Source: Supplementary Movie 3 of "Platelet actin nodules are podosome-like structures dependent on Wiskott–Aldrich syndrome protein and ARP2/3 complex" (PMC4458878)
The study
The authors use super-resolution, electron and live-cell microscopy to study actin nodules, small F-actin structures found in platelets during early adhesion and spreading, and test which proteins act in their formation.

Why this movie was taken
It is part of the tests of the ARP2/3 complex, which nucleates branched actin. Live platelets from Lifeact-GFP mice settle on a fibrinogen-coated surface. Lifeact-GFP labels F-actin, shown in greyscale. Two panels side by side: the right-hand platelets were treated with the ARP2/3 inhibitor CK666 for 10 min before spreading (20 µM in the caption; the methods give 10 µM); the left panel is presumably the untreated control. Imaging is probably TIRF, which favours signal near the glass, as the methods give for live Lifeact-GFP platelets. One image every 2.5 s; the printed clock (min:s) runs from 00:00 to 10:02. Scale bar 5 µm. The left panel is dark in the last frame; the paper does not say why.

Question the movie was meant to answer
How do platelet shape, contact area and F-actin change over time on fibrinogen, with and without the ARP2/3 inhibitor?

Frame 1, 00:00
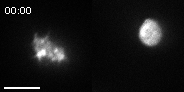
Platelets that touch fibrinogen bind it through the integrin αIIbβ3, and signalling from that receptor sets actin assembling against the membrane. In other work, spreading platelets first push out filopodia, thin bundles of unbranched filaments, and form actin nodules, then fill out with lamellipodia, sheets driven by branched networks that ARP2/3 nucleates. Contractile myosin and stress fibres follow. On fibrinogen alone, most mouse platelets stop at the nodule and filopodium stage (PMC7186844). CK666 holds ARP2/3 inactive, so the comparison asks which of these steps need branching; formin-built filaments should be largely spared.

The presumed control has already begun responding to the surface. Its contact zone, about 5 by 3 µm, is ragged, with short spikes that are probably early filopodia, and its F-actin is concentrated in a few strong foci over a weaker meshwork. These foci could be nascent nodules, though they are large and unresolved here, and the two-lobed outline leaves open a second platelet.

The CK666-treated platelet is still a compact, smooth oval of roughly 3 by 4 µm. Lifeact fills it without protrusions or discrete foci, but one flank is about half as bright again as the opposite one, through more F-actin there or closer apposition to the glass. The drug may explain this simple shape, but so may a more recent landing, since one frame cannot show how long each platelet has been in contact.

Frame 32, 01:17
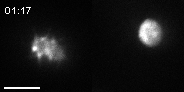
The control platelet is rebuilding its actin from one site to another within tens of seconds, while hardly enlarging its contact. The strong focus near one margin splits by about 00:12 and has largely dispersed by 00:40. A new F-actin band appears along the neighbouring edge at 00:25, while the old focus is still present, so local assembly is more likely than sliding of one structure. The band is strongest around 00:40–00:52, then shrinks to one compact spot. Rapid nucleation followed by disassembly, probably by cofilin, would explain this turnover. The spot is a nodule candidate, but its lifetime and branching are untested here. Foci in the other lobe also fade as the gap between lobes fills, making a single platelet more likely. Short spikes persist.

The CK666-treated platelet remains a smooth oval without protrusions or discrete foci. Its signal stays graded across the contact, about half as bright again on one flank as on the other, so its F-actin or its closeness to the glass is polarised even though no compact structure forms. Some of the diffuse signal may be Lifeact that is not bound to filaments. ARP2/3 inhibition could hold it here, but weak activation or late attachment could too.

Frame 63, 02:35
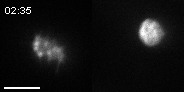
The control platelet keeps turning over its F-actin and now pushes out a clear filopodium. The compact spot seen at 01:17 weakens by 01:30 and merges into a new band along that edge, while the neighbouring lower focus peaks near 01:42 and then persists, dimmer, to 02:35. That longer-lived focus is a better nodule candidate, though its structure is unresolved. At the opposite end, a thin process emerges around 02:10–02:22 and reaches roughly 1.5 µm by 02:35. Parallel filaments elongating at their tips, probably aided by formins or Ena/VASP proteins, would explain this growth. Contact area barely changes, so no lamellipodial spreading is evident.

The CK666-treated platelet is not inert: one flank bulges by 01:55, becomes a short point by 02:10, then blunts by 02:35. This may be a brief unbranched protrusion or a small membrane bulge. Its internal mottling shifts without leaving a lasting focus, consistent with ARP2/3 inhibition but still explicable by weak activation.

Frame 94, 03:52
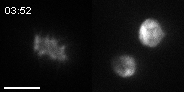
A second CK666-treated platelet lands, apparently edge-first, and settles flat. Its contact appears at 02:37 as a 1–1.5 µm streak that stays dim for about half a minute, brightens from about 03:12, broadens at 03:27, then becomes a disc roughly 3 µm across by 03:52. The far side appears last and stays dim, so a resting discoid platelet tipping onto fibrinogen explains this better than lamellipodial growth. An untreated platelet filmed in this study in both TIRF and whole-cell illumination does just that: it stands on edge above a faint TIRF streak, then falls flat. Adhesion therefore proceeds with the inhibitor present, and this platelet's contact time is now known.

The first treated platelet makes a sharp point on one flank at 02:45–02:47 that has blunted within about five seconds, too brief to tell a protrusion from a flicker of membrane height. The opposite point persists as a small nub, so its earlier blunting was not full retraction. The point arose on the flank that has been brighter since the start; this bias strengthens slightly by 03:45–03:57, but the contact scarcely enlarges.

The control's filopodium keeps extending to about 02:45, reaching roughly 1.6 µm. It then dims along its length with its tip drawing back only a little, and is barely visible by 03:07. Loss of F-actin or lifting off the glass therefore explains its disappearance better than simple retraction. The edge band peaks at 02:40–02:50 and condenses to a compact spot that fades after about 03:22, while a second F-actin patch gathers at the opposite end around 03:07–03:15. Short spikes remain; the overall dimming could be actin disassembly or bleaching.

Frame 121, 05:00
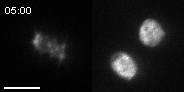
The newly landed CK666-treated platelet completes its attachment and begins to change shape. Its dim side brightens by 04:05, leaving a ring around a weaker centre that fills in from about 04:37. The rim probably came close to the fibrinogen first and the centre followed, although F-actin assembly at the rim could also give a ring. A short spike appears by 04:02, persists to 04:25, then blunts into the margin as the contact becomes an oval about 4 µm long. This platelet first touched at 02:37, so a small protrusion can form within about 85 s of contact despite the drug. A faint margin beside the oval reaches almost half a micrometre farther out by 04:40; it could be a thin extension or membrane not yet settled.

The first treated platelet keeps its one-sided F-actin enrichment past 04:25, and the bias only softens towards 05:00. Its nub and area are unchanged, so late arrival no longer readily explains its limited spreading.

The control still remodels: a compact spot at 04:37 is gone by about 04:52, while F-actin builds at one end. Bleaching alone therefore cannot explain its changing signal. Its contact also draws out, from roughly 5.4 by 2.9 µm at 04:00 to 5.8 by 2.6 µm at 05:00 with little change in area, so this platelet is elongating rather than spreading.

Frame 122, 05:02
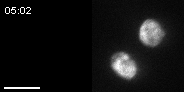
The control platelet's record stops here, so nothing can be concluded about its fate. Its F-actin was still concentrated at both ends at 05:00, and one 2.5 s step later even the camera background is gone, which neither detachment nor actin disassembly could cause. Over the five minutes shown, this platelet kept reorganising F-actin into transient foci and bands and extended short protrusions, but never filled out a broad lamellipodium. Later changes in the treated platelets therefore have no time-matched control here.

The two CK666-treated platelets stay attached, with essentially the same contact areas. The first keeps its small nub and mottled, fairly even Lifeact signal. In the later-landed one, the signal looks patchier, with a brighter patch beside one margin and a weaker interior. Local actin rearrangement or a slight change in membrane height could explain that, but one frame cannot establish a new focus or nodule.

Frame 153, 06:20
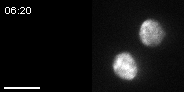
The later-landed CK666-treated platelet consolidates its contact rather than spreading. Its dim sector, which lies to one side of the cell rather than facing its neighbour or pointing away from it, persists to about 05:50 and then brightens to match the rest by about 05:57. The outer edge there does not advance and draws in slightly by 06:20. Thin or loosely apposed membrane settling onto the fibrinogen would explain this best; a growing lamellipodium would not.

Inside, the patch noted at 05:02 is still present at 05:15 and then merges into a broad band across the contact around 05:30–05:45, while F-actin stays enriched but shifting along one flank. Actin is therefore probably still rearranging with the inhibitor present, through formin-built filaments or incompletely blocked ARP2/3, but no compact, lasting nodule candidate appears. Its brightest parts now saturate the display, so fine structure within them could be missed.

The first treated platelet raises a tiny point opposite its nub from about 05:25 to 05:55, which is lost by 06:20. The nub persists faintly, and F-actin remains biased toward the flank opposite it, as it has been from the start. More than three minutes after the second platelet landed, neither has spread broadly. That fits a need for branched actin, but weak activation remains possible.

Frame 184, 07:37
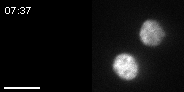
Both CK666-treated platelets keep redistributing F-actin within an almost fixed contact area, so adhesion and actin remodelling continue without spreading. In the later-landed platelet, Lifeact gathers into a broad off-centre patch by 06:32–06:45, shifts deeper into the contact by 07:00, then loosens into coarse mottling by 07:37 as the oval rounds slightly. Local assembly and disassembly of unbranched filaments, or residual ARP2/3 activity, could drive this; the membrane rising and falling near the glass could also contribute. The patch saturates the display, so a small focus inside it would be hidden.

The first platelet, whose signal is no longer saturated, builds a small F-actin enrichment on the flank opposite its nub. It is brightest at about 07:12, elongates along that margin by 07:25 and is largely gone by 07:37. It lasts well under a minute and is too diffuse to call a nodule. The nub varies in strength but never lengthens into a filopodium. Its overall dimming may be bleaching. Five minutes after the second landing, slow activation alone explains the lack of spreading less well, but poor responsiveness remains possible.

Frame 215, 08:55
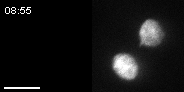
The first CK666-treated platelet now pushes out a short, filopodium-like spike, so this cell can still make a thin protrusion with the inhibitor present. F-actin gathers beneath the flank facing its neighbour in separate bursts, near 07:45, 08:07 and 08:30, dispersing between them within about 20 s. The margin sharpens into a corner during the second burst, a thin process is visible by 08:17, and it reaches about 0.6 µm beyond the old edge by 08:30 as the third burst peaks at its base. It persists to 08:55 with a broader base, while the enrichment behind it fades. Repeated actin assembly at one site probably fed an unbranched bundle, elongated by formins or Ena/VASP proteins, although an existing process lowering onto the glass could look similar. Because the tip passes the former margin, a retraction fibre is less likely. The spike weakens the idea that this platelet is simply unresponsive.

The later-landed platelet becomes a slightly longer oval as its F-actin shifts between broad patches, ending in a diffuse, off-centre concentration with no nodule evident. Neither contact enlarges appreciably, so lamellipodial spreading is still absent.

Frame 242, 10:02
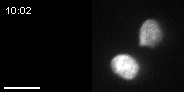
The first CK666-treated platelet turns its spike into a broad corner. The tip draws back to about 0.3 µm beyond the old edge by 09:05–09:12, F-actin gathers behind it from about 09:17, and the flank then pushes out again to 0.5–0.6 µm by 09:45, now as a blunt, actin-filled angle that lasts to 10:02. Renewed assembly spreading along the membrane beside the spike would explain this, through unbranched filaments or residual ARP2/3 activity. The change is too local to call a lamellipodium.

The later-landed platelet gathers F-actin into a broad patch to one side of its contact, clearest from 09:30 to 09:50, then loosens it toward the centre. The patch saturates the display, so its true size and sharpness are unknown. The outline widens slightly as one margin flattens, with little net gain in area.

Some seven minutes after the second landing, both treated platelets adhere, remodel actin and make small points, but neither spreads or shows a discrete nodule. Untreated platelets in this study's other movies form sharp foci and several filopodia within about a minute of first contact. The contrast fits a need for ARP2/3 in nodule formation. The scarcity of filopodia is less expected, because platelets lacking ARP2/3 subunits still make prominent filopodia (PMC7666582, PMC5382316), so weak activation may contribute. A spreading defect remains unproven, because the control had not spread broadly before its record ended.

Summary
Platelets that bind fibrinogen through αIIbβ3 integrin start assembling actin against the membrane. In other work, filopodia and actin nodules come first, then ARP2/3-driven lamellipodia; on fibrinogen alone, most mouse platelets stay at the nodule and filopodium stage (PMC7186844).

The presumed control was already ragged at 00:00, with spikes and strong F-actin foci. Over five minutes it dismantled and rebuilt foci and bands within tens of seconds, and extended a filopodium that reached about 1.6 µm by 02:45 before fading. It lengthened and narrowed slightly but never spread broadly, and its record ends at 05:02.

The first CK666-treated platelet stayed a smooth, rounded contact, with Lifeact persistently stronger on one flank and a small nub on the other from about 02:05. It pushed out a short spike from 08:17, which drew back partly and then advanced again as a blunt corner by 10:02. A second treated platelet landed edge-first at 02:37, settled into an oval by 05:00, and then shifted F-actin between diffuse patches with little gain in area. With the inhibitor present, platelets still adhered, remodelled actin and made small points, probably using unbranched filaments or residual ARP2/3 activity.

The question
The movie answers this partly. Shape and F-actin organisation differ clearly: the control is irregular and spiky with sharp, short-lived foci (00:00, 02:35), whereas treated platelets stay rounded with graded, mottled or diffuse F-actin (05:02, 07:37), apart from the late corner (10:02). Relative to each cell's own signal, the control's strongest foci stand out roughly 1.2 to 2.6 times as much as anything in the first treated platelet. The later-landed platelet saturates the display after about 05:30, so fine foci could be hidden there. Untreated platelets in this study's other movies also land edge-first, but show compact foci and several filopodia within about a minute of first contact, whereas the second treated platelet shows neither in more than seven minutes beyond one short spike. This fits a need for ARP2/3 in forming compact foci, as does the loss of podosome-like nodules in human platelets lacking ARPC1B (PMC5382316), but nodules are not resolved here and the control's foci are only candidates.

Contact area changes little in either condition once platelets have settled, so a spreading defect is not shown. There is one control platelet, two treated ones, no matched contact times within this movie and no control after 05:02. Platelets lacking ARP2/3 subunits still make prominent filopodia (PMC7666582, PMC5382316), so the near absence of filopodia here leaves weak activation, or another effect of the treatment, possible.

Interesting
1. The first treated platelet makes its spike late, after at least eight minutes on the surface, on the flank facing its neighbour, and F-actin gathers there in repeated bursts (about 07:45, 08:07 and 08:30). Formins may slowly build bundles without ARP2/3, perhaps prompted by factors the neighbour secretes. The spike is fairly certain; the neighbour's influence is a guess. Combining CK666 with a formin inhibitor, and comparing isolated with paired platelets with and without ADP scavenging, would test both.

2. The later-landed platelet is brighter at 10:02 than at 05:02 while the first dims. It may still be accumulating F-actin or pressing closer to the glass as the first bleaches or loses actin. The divergence is clear, and saturation understates it; its cause is not known. A membrane dye imaged alongside Lifeact, with bleaching controls, would separate these.

3. In the control, a new band forms beside a focus that is still present (00:25), suggesting fresh nucleation rather than sliding. I am moderately sure. Photoactivatable actin or FRAP could test this, and adding CK666 during imaging would show whether ARP2/3 drives it.

